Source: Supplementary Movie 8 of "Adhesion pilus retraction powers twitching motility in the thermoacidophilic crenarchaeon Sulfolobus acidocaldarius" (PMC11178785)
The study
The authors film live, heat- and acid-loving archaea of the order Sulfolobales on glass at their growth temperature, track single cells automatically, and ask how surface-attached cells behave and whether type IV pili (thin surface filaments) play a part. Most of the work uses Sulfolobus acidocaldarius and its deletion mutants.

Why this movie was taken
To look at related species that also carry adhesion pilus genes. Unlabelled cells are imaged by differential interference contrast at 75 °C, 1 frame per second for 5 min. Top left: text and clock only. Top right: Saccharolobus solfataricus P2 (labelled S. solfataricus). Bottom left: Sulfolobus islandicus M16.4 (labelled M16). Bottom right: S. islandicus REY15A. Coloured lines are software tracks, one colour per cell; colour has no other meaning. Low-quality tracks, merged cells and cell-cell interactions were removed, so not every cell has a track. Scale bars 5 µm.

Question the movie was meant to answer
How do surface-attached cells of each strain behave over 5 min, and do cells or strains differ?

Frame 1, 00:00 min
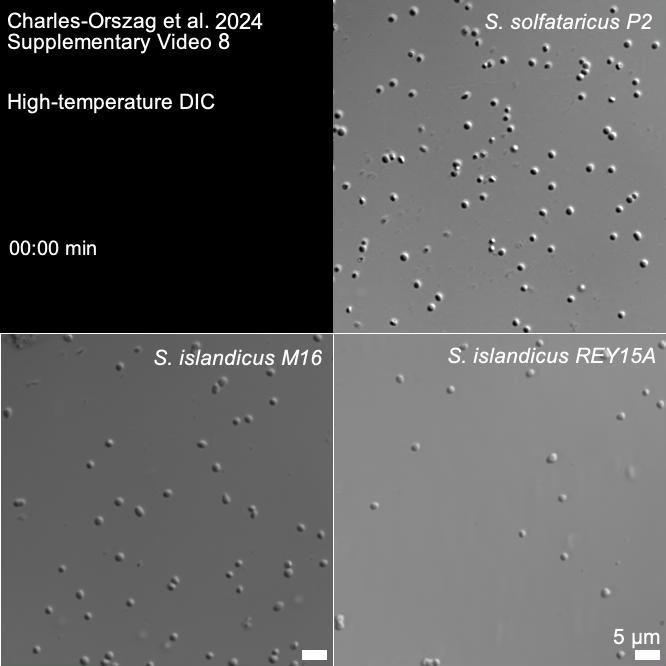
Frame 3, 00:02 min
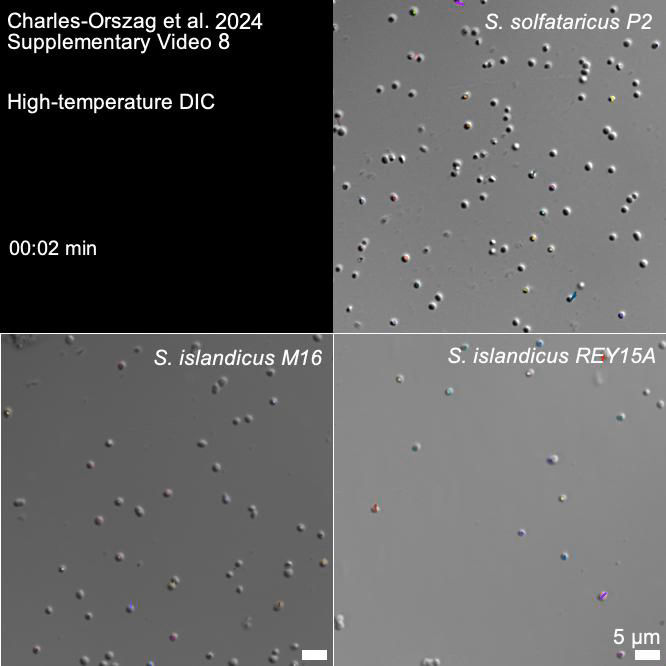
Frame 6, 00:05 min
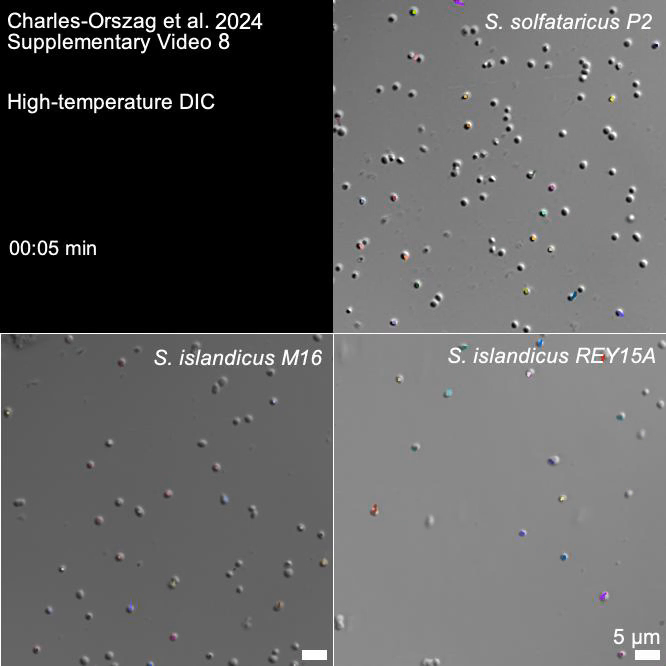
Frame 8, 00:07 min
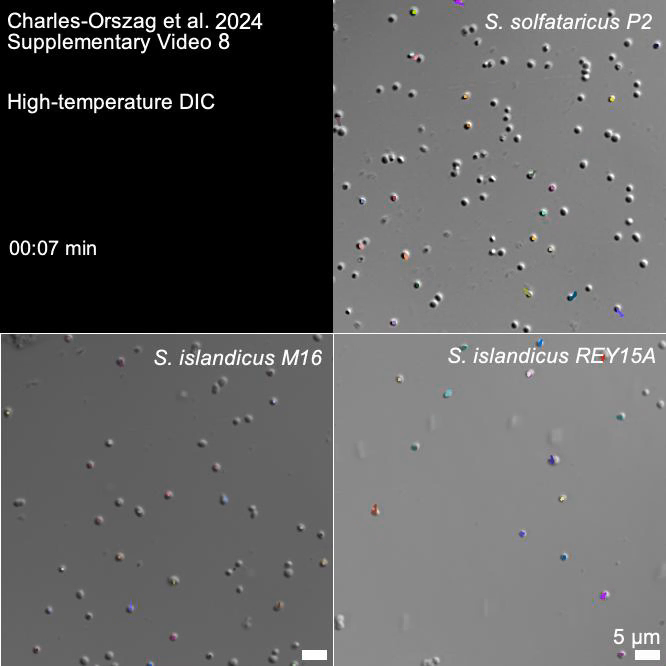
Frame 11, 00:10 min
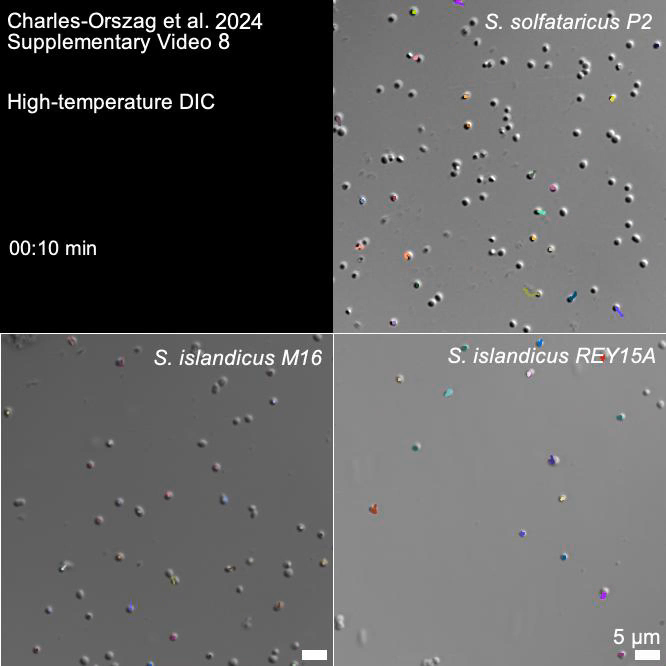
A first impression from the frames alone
Moving cells share a heading while stationary neighbours do not drift. In the frames the longest S. solfataricus paths all run obliquely the same way. The earlier count gave 31 of 39 cells that moved more than 1 µm within 90° of one direction over the first 150 s, with no net drift of non-movers. Stage drift would move all cells, so the bias acts only on cells free to move. Independent pilus pulls should have random headings. Inference: slow flow acts on cells between tethers, or cells respond to a gradient (heat, oxygen, light). Directional surface movement up a gradient would be notable in an archaeon.

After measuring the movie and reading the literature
Crawling archaea lean the way free cells flow
In one film of heat-loving archaea, 74 of 97 moving tracks on the glass lean the same way, probably because warm liquid drifts that way, as free cells in the same picture suggest.

The test that would settle the cause, reversing or measuring the flow with beads, cannot be run from these files, and the flow measurement in the key field is modest. What follows is therefore a probable, not a proven, explanation.

Saccharolobus solfataricus cells on hot glass are thought to move by pulling on pili, in any direction. In this one field they do not: 74 of 97 moving tracks lie within 90° of up-right, and 30 of 40 over 150 s, close to the first reader's 31 of 39. The lean is present in all thirds of the movie and in the authors' own overlay, 17 of 21. Track fragments inflate these counts. Cells that stay put shift by less than 0.1 µm, so the stage did not carry the movers. Single jumps are almost random; the bias is a small push added to them.

The first reader offered flow or a gradient. Suspended cells in the same fields act as a flow meter. In S. solfataricus their strongest sector is 40°, the crawlers' heading, at three of three detector settings but above all controls at only two; other methods found little there. In Movie 6 the match is clear in two of three fields: ΔaapB (flow 120°, crawlers 117°, 10 of 11) and ΔaapX (140°, 138°, 12 of 12). S. islandicus REY15A has obvious downward flow, but only four crawlers over 3 µm follow it. M16.4 movers are not aligned overall (24 of 43), although its 12 longest roughly match. ΔaapA disagrees, with one mover.

Headings thus differ between fields and follow the flow where both are well measured. Passive pushing by convection is the best explanation for S. solfataricus (about 80%). A heat gradient collinear with flow, or an active response by piliated cells, is not excluded.

The source paper names this mechanism for ΔaapB and ΔaapX, which 'detach and roll away' in 'high convection flows'. For S. solfataricus it reports displacement and persistence as twitching, without heading or flow. An earlier paper said surface movement of S. acidocaldarius was independent of suspended cells. What is left as new is a caveat from one field: part of the net displacement of wild-type S. solfataricus may be convective. Whether this affects the pooled values of Fig. 4 was not tested. It does not overturn twitching, since pilus retraction is reported directly in this species. Decisive tests: beads, a rotated chamber, killed cells, and S. solfataricus pilus mutants in several fields.

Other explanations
1. Taxis up a heat, oxygen or light gradient: ~7%. For: a 1.1 °C gradient across the field was measured in the earlier set-up and could be collinear with convection. Against: ΔaapB/ΔaapX, reported not to make pili, align at least as strongly. That is another species, so it does not exclude taxis in P2. Not tested.
2. Active flow response with pili: ~8%. Net motion is down-flow, as drag alone predicts; mutants without pili do it too. Not excluded for P2.
3. Unequal tracking, chance or one odd field: ~4%. Fragmented tracks inflate n and only one P2 field exists; but the bias shows in all thirds and in the authors' own overlay.
4. Stage drift, DIC-shear or focus artefact: ~1%. Still cells shift at most 0.07 µm in 150 s. The P2 heading does coincide with the DIC shear axis, so focus change could add a small bias; it cannot make many-µm paths, and ΔaapB/ΔaapX crawl across that axis.

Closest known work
Nearest: PMC11178785 (source; opened). Same: surface cells carried along convection in the same kind of chamber, giving aligned tracks. Differs: stated only for S. acidocaldarius ΔaapB/ΔaapX. Left as new: one wild-type S. solfataricus field in which 74 of 97 moving tracks share the direction of suspended cells. PMC8383144 (opened around search words): suggests possible convection, 1.1 °C gradient, says surface motility was independent of suspended cells in S. acidocaldarius. PMC12393216 (opened around search words): Thermus, pilus-driven upstream movement with ~40% going downstream; bacterium, imposed flow. PMC6787227 (not opened; abstract opening seen): model of twitching in shear flow. Four searches found no report of directed twitching in archaea.

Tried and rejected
First tracker lost cells under overlay colours; replaced. A check returned nothing and was rerun as a check. Blur orientation as flow meter: follows the DIC shear axis, tilted only in REY15A. Image correlation: clear for ΔaapB, REY15A, ΔaapX; M16.4 24° at lag 1 but -61° at lag 2; in P2 only a near-centre peak (12 px) that may be surface cells. The ΔaapX peak there (17 px) may likewise be rolling cells, so it is not independent. First pair histogram failed in five of six panels and gave nothing in P2. Revised pair map: clear for ΔaapB and REY15A; ΔaapX, ΔaapA and M16.4 headings changed with threshold; P2 -26°, 33°, 34°, above control only once. Sector test was run after these, so the P2 flow result is one of several attempts.

